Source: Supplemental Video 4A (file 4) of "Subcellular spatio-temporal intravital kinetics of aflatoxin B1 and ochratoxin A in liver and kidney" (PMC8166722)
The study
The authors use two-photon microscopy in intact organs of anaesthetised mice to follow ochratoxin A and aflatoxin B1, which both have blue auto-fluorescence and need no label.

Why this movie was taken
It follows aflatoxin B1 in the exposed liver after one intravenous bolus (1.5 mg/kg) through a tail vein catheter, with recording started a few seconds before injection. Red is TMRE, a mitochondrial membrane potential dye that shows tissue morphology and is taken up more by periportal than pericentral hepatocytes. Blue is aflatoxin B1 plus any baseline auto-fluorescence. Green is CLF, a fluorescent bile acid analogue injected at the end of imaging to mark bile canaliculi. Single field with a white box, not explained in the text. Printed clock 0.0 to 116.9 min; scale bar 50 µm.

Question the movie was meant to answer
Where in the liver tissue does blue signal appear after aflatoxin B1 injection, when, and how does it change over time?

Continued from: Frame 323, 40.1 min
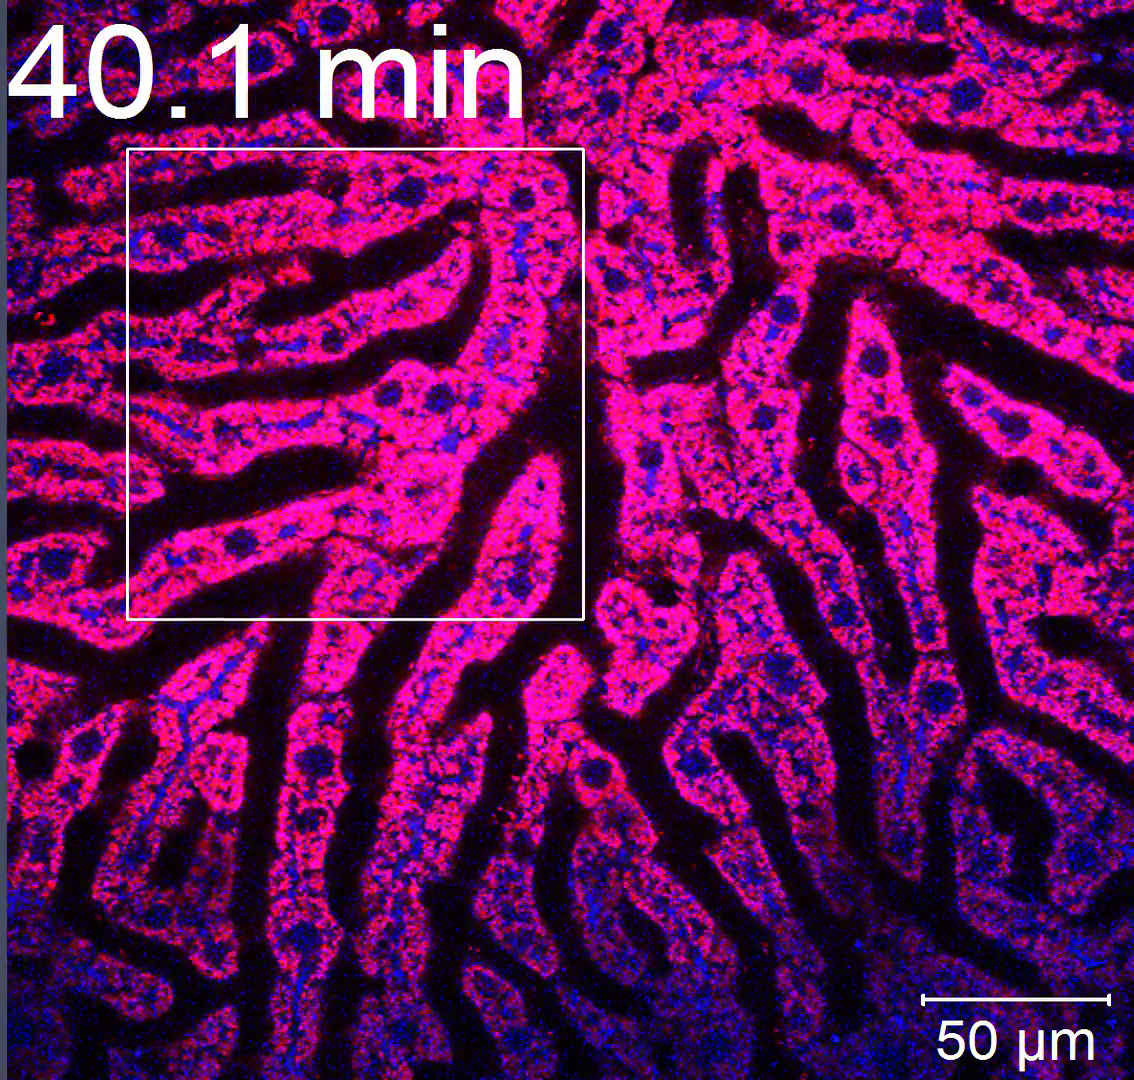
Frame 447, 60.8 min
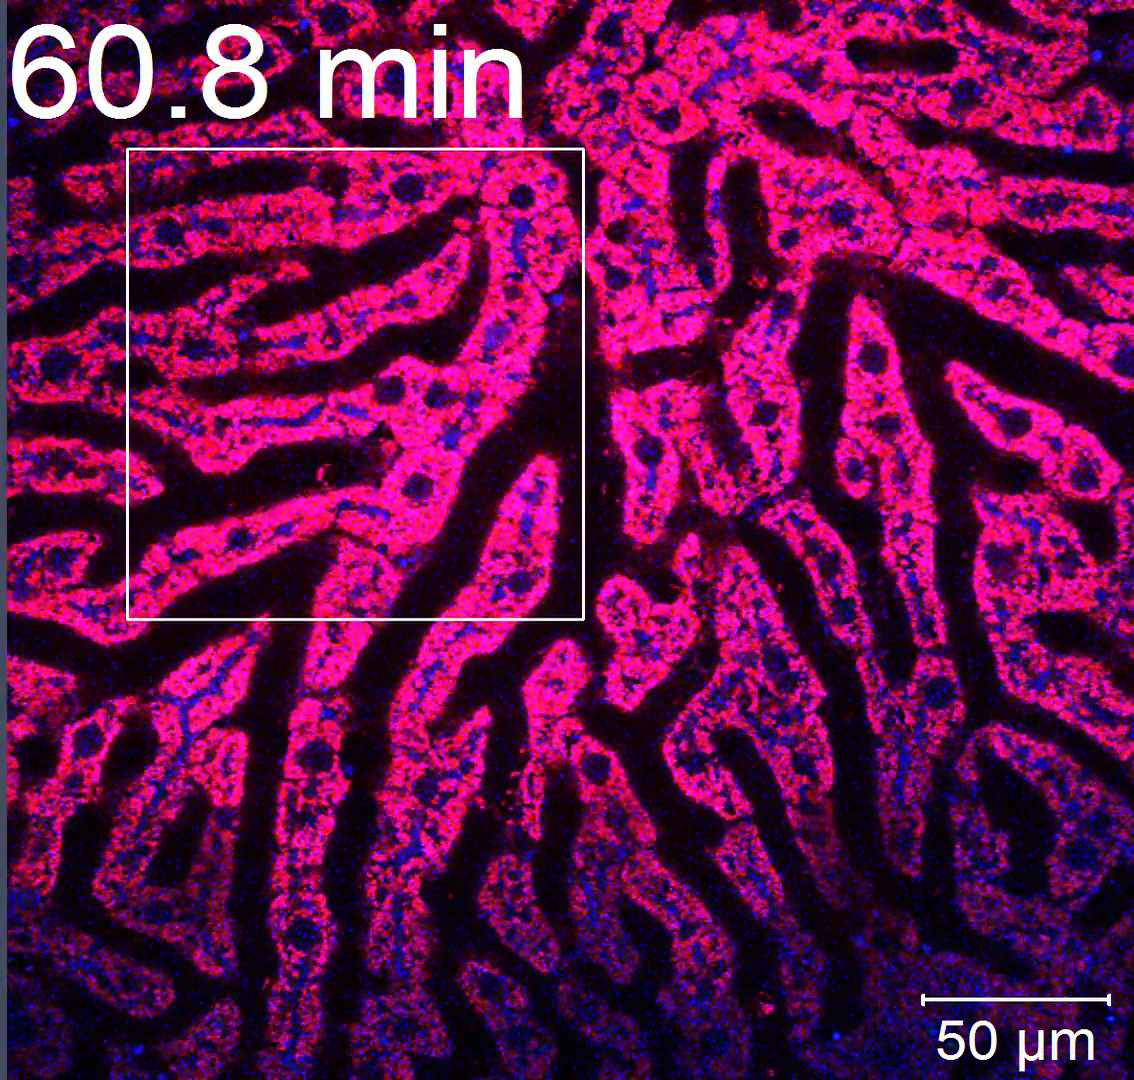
Hepatocytes are in the slow tail of aflatoxin B1 clearance. Nuclei and cytoplasm dim a little further between 40.1 and 60.8 min, with no abrupt step and no sign of a slower zone: the TMRE-poor, probably pericentral cords fall along with the others. Slow loss after the early fall fits a shrinking exchangeable pool, with a growing share of what remains being native fluorescence.

The tracks between hepatocytes are still brighter than nuclei, but they too are now emptying, losing about a third of their excess over baseline in these 20 minutes. This fits bile that receives less toxin or metabolite as the cells run out. Such slow emptying need not conflict with open canaliculi, because solute movement in mouse canaliculi has been reported to be dominated by diffusion, with directed flow only in ducts (PMC7527507). Focal drift, which also brings a new nucleus into view, sharpens some tracks.

A few small bright toxin-channel spots lie along sinusoid walls, one becoming clear by about 50 min as it drifts into focus. At least two were at matching sites before the bolus, so these are native fluorescence, probably retinoid droplets in stellate cells or lysosomes in Kupffer cells, not toxin returning to blood. TMRE remains granular, so mitochondria show no gross depolarisation at one hour.

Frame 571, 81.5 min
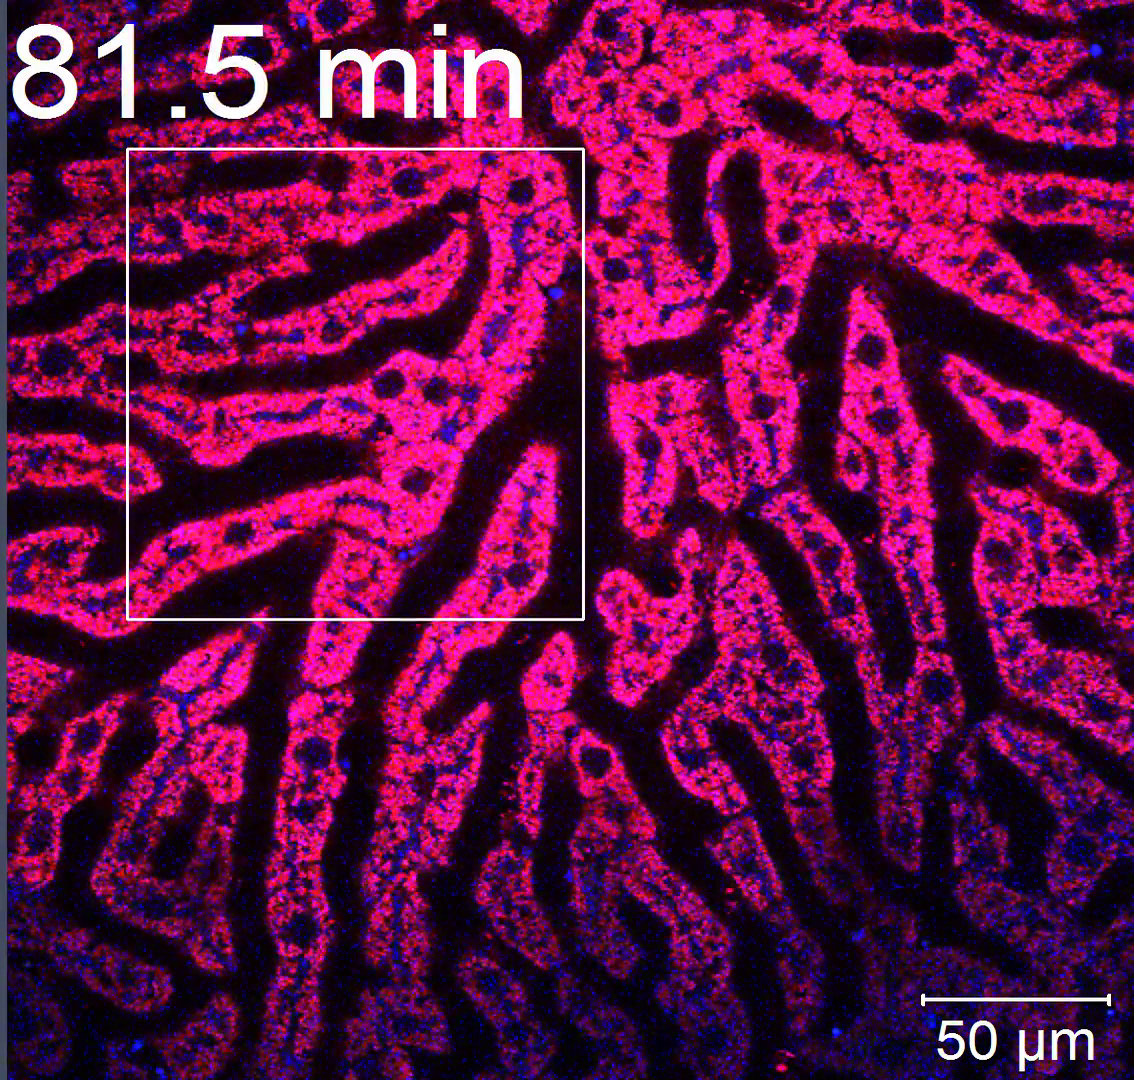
Hepatocytes are still slowly losing aflatoxin B1 signal, with no new phase of uptake or release. Between 60.8 and 81.5 min, nuclei darken slightly further in most cords, by similar amounts in the TMRE-rich and the TMRE-poor, probably pericentral cords. Such a shallow decline suggests that most of the exchangeable toxin has gone and the signal is nearing native fluorescence, though the movie cannot exclude a small bound fraction.

The tracks between hepatocytes keep their courses but again lose about a third of their excess over baseline. A steady fall toward the dark state they had before the bolus favours draining toxin or metabolites over stable lysosomal autofluorescence, although slight focal shifts also alter single tracks and CLF has yet to mark the canaliculi.

By contrast, several bright spots along the sinusoid walls stay in place and bright as hepatocytes dim. That fits native stores in resident stellate or Kupffer cells, not toxin carried by blood. Sinusoids remain open and nearly toxin-free, and TMRE stays granular, showing no gross mitochondrial depolarisation.

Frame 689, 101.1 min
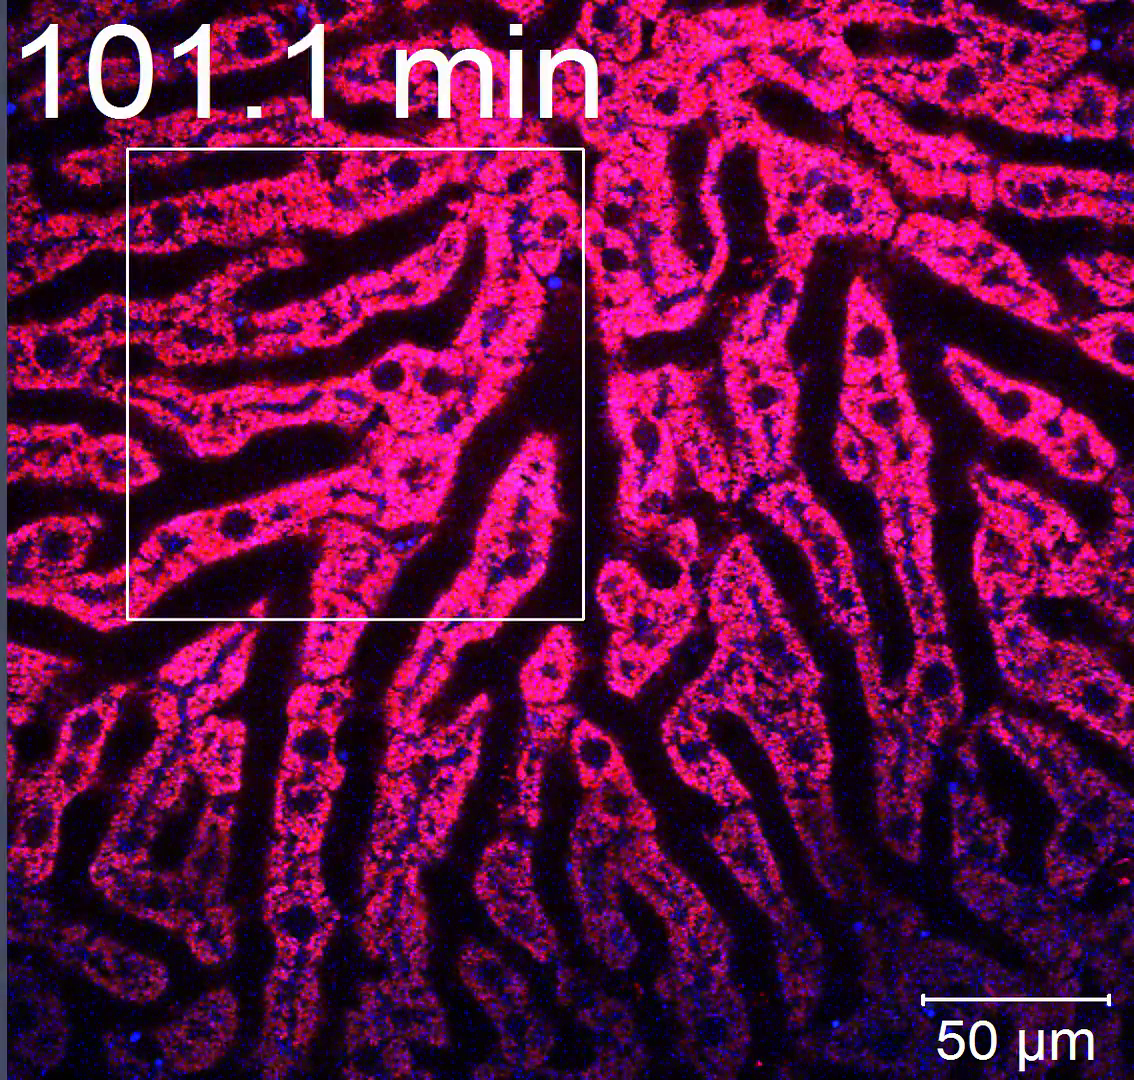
Hepatocytes are close to a plateau: between 81.5 and 101.1 min the aflatoxin B1 signal in nuclei and cytoplasm falls only marginally, with no second uptake or release. Nuclei in both zones remain slightly brighter than before the bolus, which could be retained metabolites, bound toxin or a small change in focal plane. The TMRE-poor, probably pericentral cords still look relatively toxin-rich, but their TMRE has itself faded by about a quarter since the start, so this ratio is no guide to their toxin content.

The tracks between hepatocytes keep their courses and go on fading, again by about a third of their remaining excess, and are now little brighter than nuclei. Such continued emptying fits residual toxin or metabolites leaving bile and is hard to explain by stable autofluorescence. CLF has not appeared, so their identity as canaliculi is still unconfirmed.

Nuclei that appear or vanish, and newly crisp cell borders, reflect a small focal shift, not cell change. Several sinusoid-wall spots stay put, as expected of resident cells. TMRE is still granular and excluded from nuclei; its slow fading could be bleaching, dye loss or a modest fall in potential, but not gross depolarisation.

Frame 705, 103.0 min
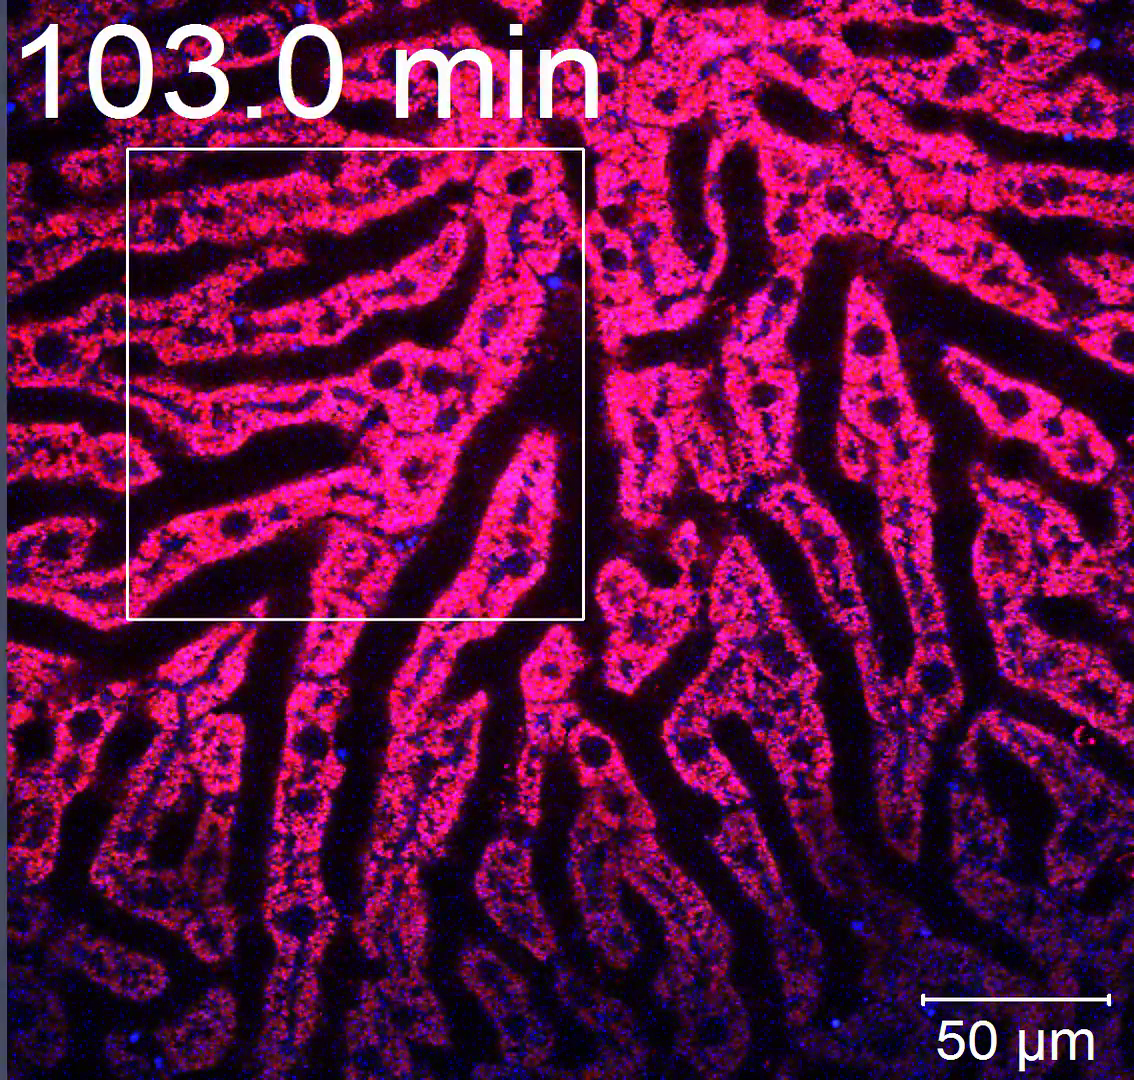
Hepatocytes hold their plateau over these two minutes. Aflatoxin-channel signal in nuclei, cytoplasm and the tracks between cells does not change beyond frame-to-frame variation, so any remaining clearance or secretion is too slow to detect over this time. Small differences in nuclei and cell borders come from slight focal drift. No CLF is visible in the tracks, so their identity as canaliculi is still untested.

The sinusoids remain open and nearly toxin-free. A TMRE-bright, C-shaped profile lies in one central sinusoid at 102.1 and 102.5 min and is gone by 102.9 min; a similar one arrives beside a cord on the right by 102.8 min and is still in the same place at 103.0 min. These are probably leukocytes, with polarised mitochondria curved around an unstained nucleus; mature red cells lack mitochondria. Pausing for many seconds means they are slowed by or attached to the wall, so they say little about the speed of blood flow. The toxin-channel spots along sinusoid walls stay put, as expected of resident cells, and granular TMRE shows that hepatocyte mitochondria remain polarised.

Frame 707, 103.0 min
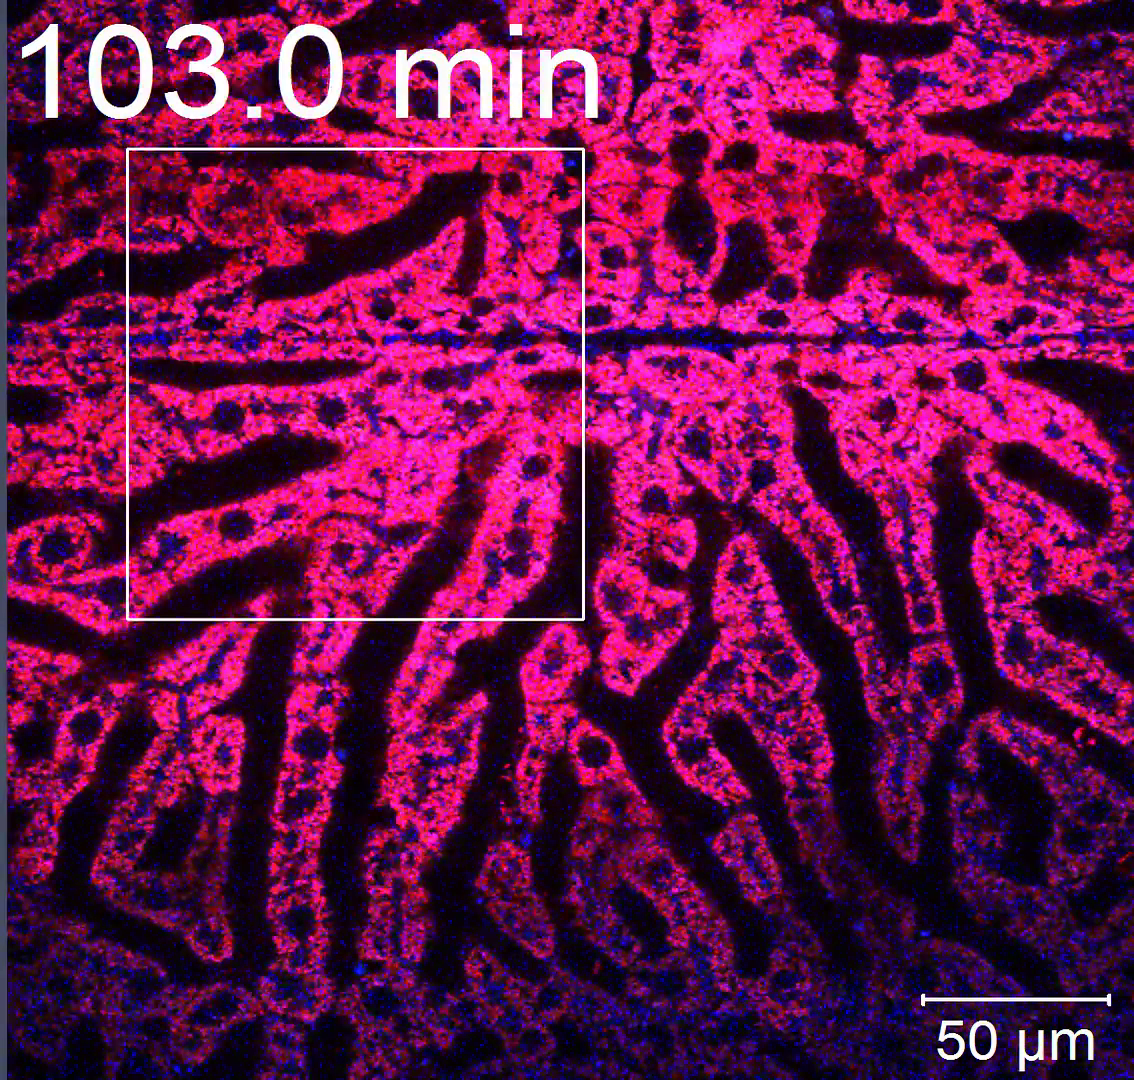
Hepatocytes have not changed their handling of aflatoxin B1; the organ itself has moved. Within one printed clock step, the upper cords and lowest margin are replaced by other cells and sinusoid profiles, while the cords in between keep nearly the same nuclei and borders. This patchwork fits liver displacement during the line-by-line scan, probably a breath or handling of the anaesthetised mouse, not sinusoids closing or cells rearranging. The long, dark slit with toxin-channel signal follows the scan direction and has no counterpart a moment earlier, so it is probably a motion-distorted border or gap, not a newly filled canaliculus or vessel.

In the steady cords, toxin signal and granular TMRE are unchanged, and no CLF is evident. The probable leukocyte in the right-hand sinusoid keeps its place and its C-shaped outline through the movement, which supports a cell attached to the wall.

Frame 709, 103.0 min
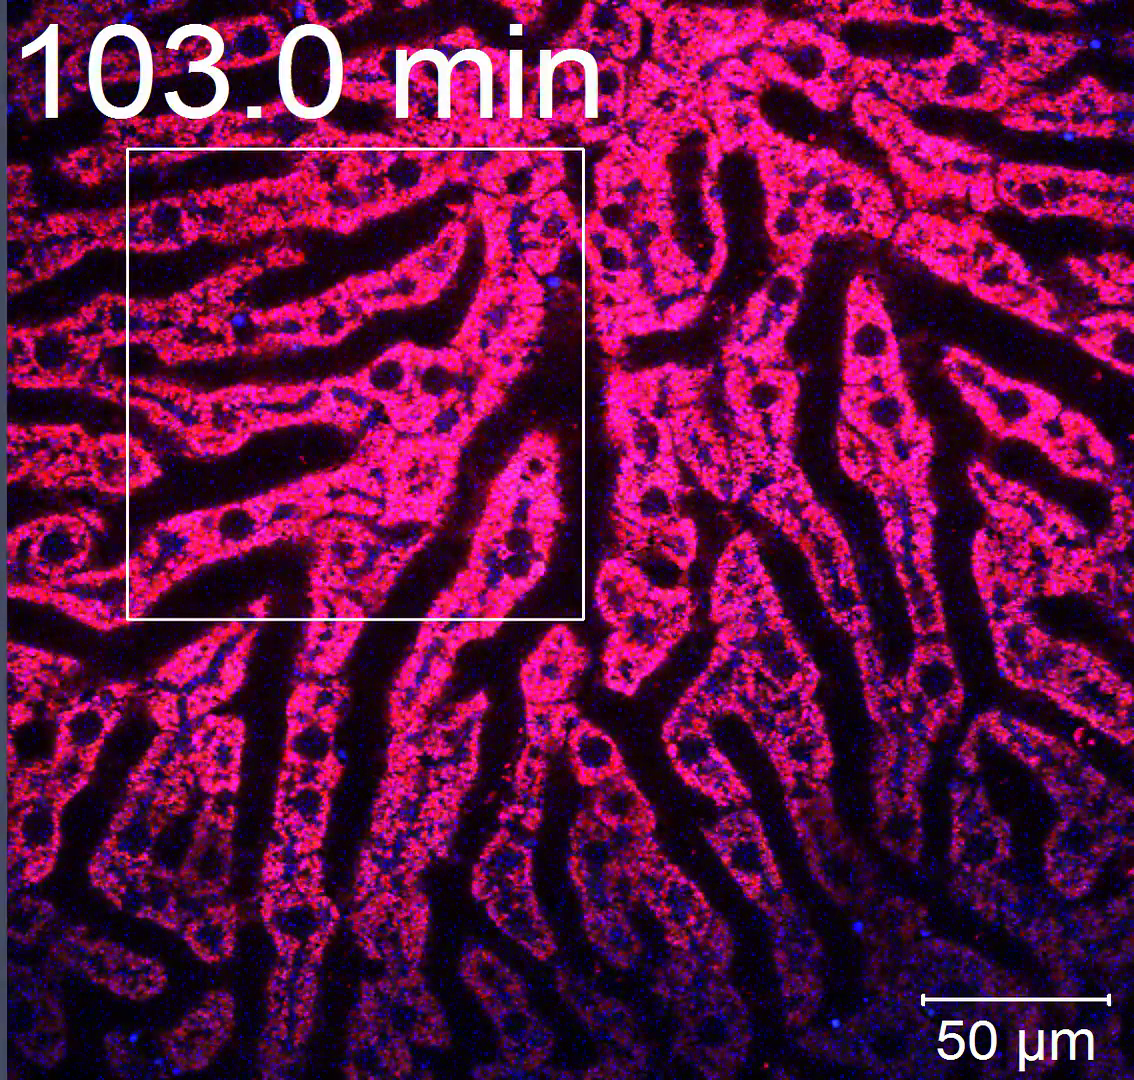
Hepatocytes have not changed; the liver has settled after its brief displacement. Within the same printed clock step, the upper cords and lowest margin again form continuous plates between open sinusoids, while the cords in between keep their nuclei and borders. The long slit with toxin-channel signal has vanished. A vessel or canaliculus could not open and close across so many cells this quickly, so this supports the earlier reading of a motion-distorted border or gap, with a breath or handling as the probable cause.

Hepatocyte nuclei stay dim in the toxin channel, and faint tracks still run along the middle of several cords, so the aflatoxin plateau is undisturbed. Granular TMRE shows mitochondria still polarised. The probable leukocyte in the right-hand sinusoid is still there with a C-shaped outline, as expected of a slow or adherent cell, although the interval is very short. No CLF is evident, so the tracks are still unconfirmed as canaliculi.

